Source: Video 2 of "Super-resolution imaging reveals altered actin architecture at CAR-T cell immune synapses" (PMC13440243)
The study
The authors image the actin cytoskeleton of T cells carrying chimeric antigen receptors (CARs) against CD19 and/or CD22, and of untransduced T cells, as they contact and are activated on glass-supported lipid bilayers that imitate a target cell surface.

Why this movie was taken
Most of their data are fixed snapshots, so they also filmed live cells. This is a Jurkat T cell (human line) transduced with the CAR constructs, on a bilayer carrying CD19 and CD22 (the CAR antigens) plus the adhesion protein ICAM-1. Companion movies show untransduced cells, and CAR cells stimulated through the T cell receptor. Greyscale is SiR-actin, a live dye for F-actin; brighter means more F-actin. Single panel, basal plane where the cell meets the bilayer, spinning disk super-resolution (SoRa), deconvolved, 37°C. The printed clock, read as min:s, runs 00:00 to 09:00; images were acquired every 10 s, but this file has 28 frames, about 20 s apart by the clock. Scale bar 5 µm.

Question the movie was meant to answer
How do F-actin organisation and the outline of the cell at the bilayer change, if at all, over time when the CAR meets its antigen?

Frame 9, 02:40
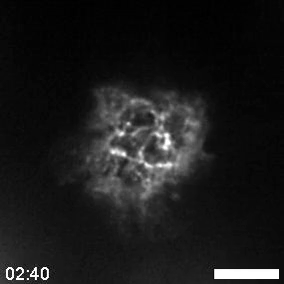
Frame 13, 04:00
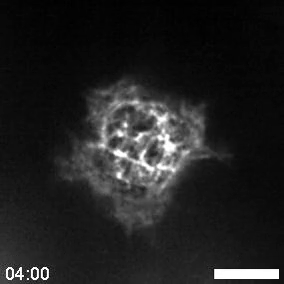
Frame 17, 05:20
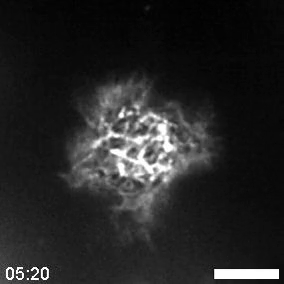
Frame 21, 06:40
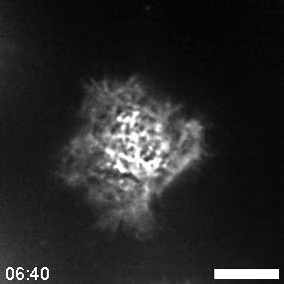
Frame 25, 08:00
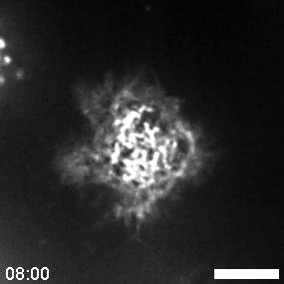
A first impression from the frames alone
The synapse centre fills with F-actin for over six minutes instead of clearing. Seen: from 02:40 the basal centre is a strand network. It brightens, subdivides its gaps and ends as a dense labyrinth, while the outer sheet stays about equally dim. Known: in T cells triggered through their own receptor, branched actin moves outward and leaves an actin-poor centre for secretion; in cytotoxic T cells, central actin recovers after granule release. Inference: CAR engagement may fail to trigger or hold the clearance programme, or the cell may already be in a recovery-like state. Secretion would then have to use sub-micron gaps or be hindered.

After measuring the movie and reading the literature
Actin thickens mid-contact in one CAR T cell
In the one engineered T cell filmed on its target antigen, actin strands in the middle of the contact become denser after a focus change instead of clearing, but a similar cell triggered through its normal receptor also brightens late in its centre, so nothing here ties the effect to the engineered receptor.

What the claim most needs is missing: more CAR-antigen cells, a verified plane, a CAR label and a granule reporter. I have one CAR-antigen cell (1 of 1) and two TCR cells, so I claim nothing about CAR-T cells in general.

The claimed beginning is an optical step. Frames 5-8 show a bright ring around a blurred interior; frame 9 shows strands inside a wide thin sheet. Fine-structure correlation collapses to 0.16 and glow far from the cell falls from 59 to 36 in that step. The cell cannot darken an empty corner, so the focal plane most likely moved. A reviewer saw the same Z shift. Clearing or filling across 02:20-02:40 cannot be judged.

After the step the centre does gain signal. In a fixed circle the mean rises from 96 to 174 and the background-corrected centre/edge ratio from 2.05 to 3.09. The safest window is frames 14-28, when a speck, assumed to lie on the substrate, keeps its width and brightness: the centre rises from 138 to 174 while the sheet does not gain. Against this, the raw annulus just outside the centre also brightens, 44 to 64, and background creep in frames 9-19 may add to the early gain.

The gain changes character. The gap floor rises to 100 at frame 20, then falls to 78, and the widest gap reopens, as if strands thicken. Yet the gap count keeps rising to 21, so neither steady filling nor pure coarsening describes it. Clipping limits the late values.

The controls split. The untransduced cell ends with a ratio of 0.86. The CAR cell triggered through its TCR clears first, then rises from 1.12 to 1.88 with thick central strands, though it keeps more dark area. Video 3 counts against CAR specificity.

My explanation, untested as to mechanism, is a small, possibly weakly activated Jurkat densifying its ordinary central ramified network, as described in antibody-activated Jurkats. SiR-actin favouring old filaments remains possible. A recovery-like state is unlikely: in cytotoxic cells recovery follows depletion and secretion. Hindered secretion is untested; NK cells release granules through sub-micron thin spots, and the paper's CAR-T products kill (Fig. S1 caption).

The paper already reports reduced clearance and a denser central mesh in fixed CAR-T cells, and its Fig. S3 shows stills of this cell. Its fixed cells mostly open a clearing by 8 min, so this cell is at one extreme. What is left is a modest time course in one cell.

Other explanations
1. Focus change makes the apparent onset (frame 8 to 9): about 95%. For: correlation loss, off-cell glow drop, and a reviewer who independently saw a Z shift. Does not explain frames 14-28.

2. Residual drift or sectioning above the bilayer as main cause of the later gain: about 20%. For: background creeps up to about frame 19, the same period as most of the gain; deconvolution was 2D only. Against: speck steady from frame 14; sheet fine contrast does not fall and rises late (0.097 to 0.126), mostly after frame 23. Speck sensitivity is uncalibrated.

3. SiR-actin loading or stabilisation of old filaments as a major contributor: about 20% (may coexist with others). For: jasplakinolide-based dye; signal also rises over time in both TCR movies. Against: uniform loading should raise the sheet equally, and it does not.

4. CAR engagement specifically fails to trigger or hold clearance: about 12%. For: Video 1 clears relative to its edge; fixed CAR cells clear less. Against: fixed primary CAR cells do open a clearing by 8 min (about 25 µm²); Video 3 regains central actin under TCR.

5. Weak activation of this cell: plausible, untested, compatible with the best explanation. A reviewer suspected it from the poor spreading.

6. Recovery after granule release: under 3%. In CTLs recovery follows depletion and secretion; no in-focus clearing precedes the gain here, and there is no granule marker.

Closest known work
- NEAREST: PMC13440243 (source, opened): low central clearance and denser central mesh, quantified in fixed primary cells. Same direction. Left as new: one live cell's post-refocus densification with late gap widening.
- PMC13371924 (passages opened): ramified central network in activated Jurkats, slightly above the glass, later contracting to a dense structure. Same look and sequence; antibody surface, not CAR.
- PMC6898998 (passages opened): lamellipodium, lamellum and ramified network in Jurkat and primary T cells on activating bilayers; no CAR.
- PMC9694822 (review, passages opened): CAR synapse listed as disorganised with partial F-actin clearance.
- PMC4448150 (passages opened): in CTLs actin depletes, stays low over 6 min, and recovers after secretion. No depletion phase seen in focus here.
- PMC3172191 (passages opened): NK granules are released through sub-micron thin spots in a pervasive network, so a filled centre need not block secretion.
- Dong 2020, Davenport 2018, Xiong 2018: known only through the source paper; not opened.

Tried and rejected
- A check segmentation: merged background glow; replaced by a check.
- Ring-to-network change as biology: rejected.
- Bleaching or repeated frames: not found.
- Uniform dye loading as sole cause: disfavoured, not excluded.
- Steady filling to the end: rejected by gap floor and gap radius.
- Pure late coarsening: also too simple, because gap count stays high.
- CAR specificity: Video 3 counts against it.
NOT RUN, because the data do not exist here: other live CAR cells, z-stack or TIRF, labelled CAR or antigen, granule reporters, unclipped raw intensities.

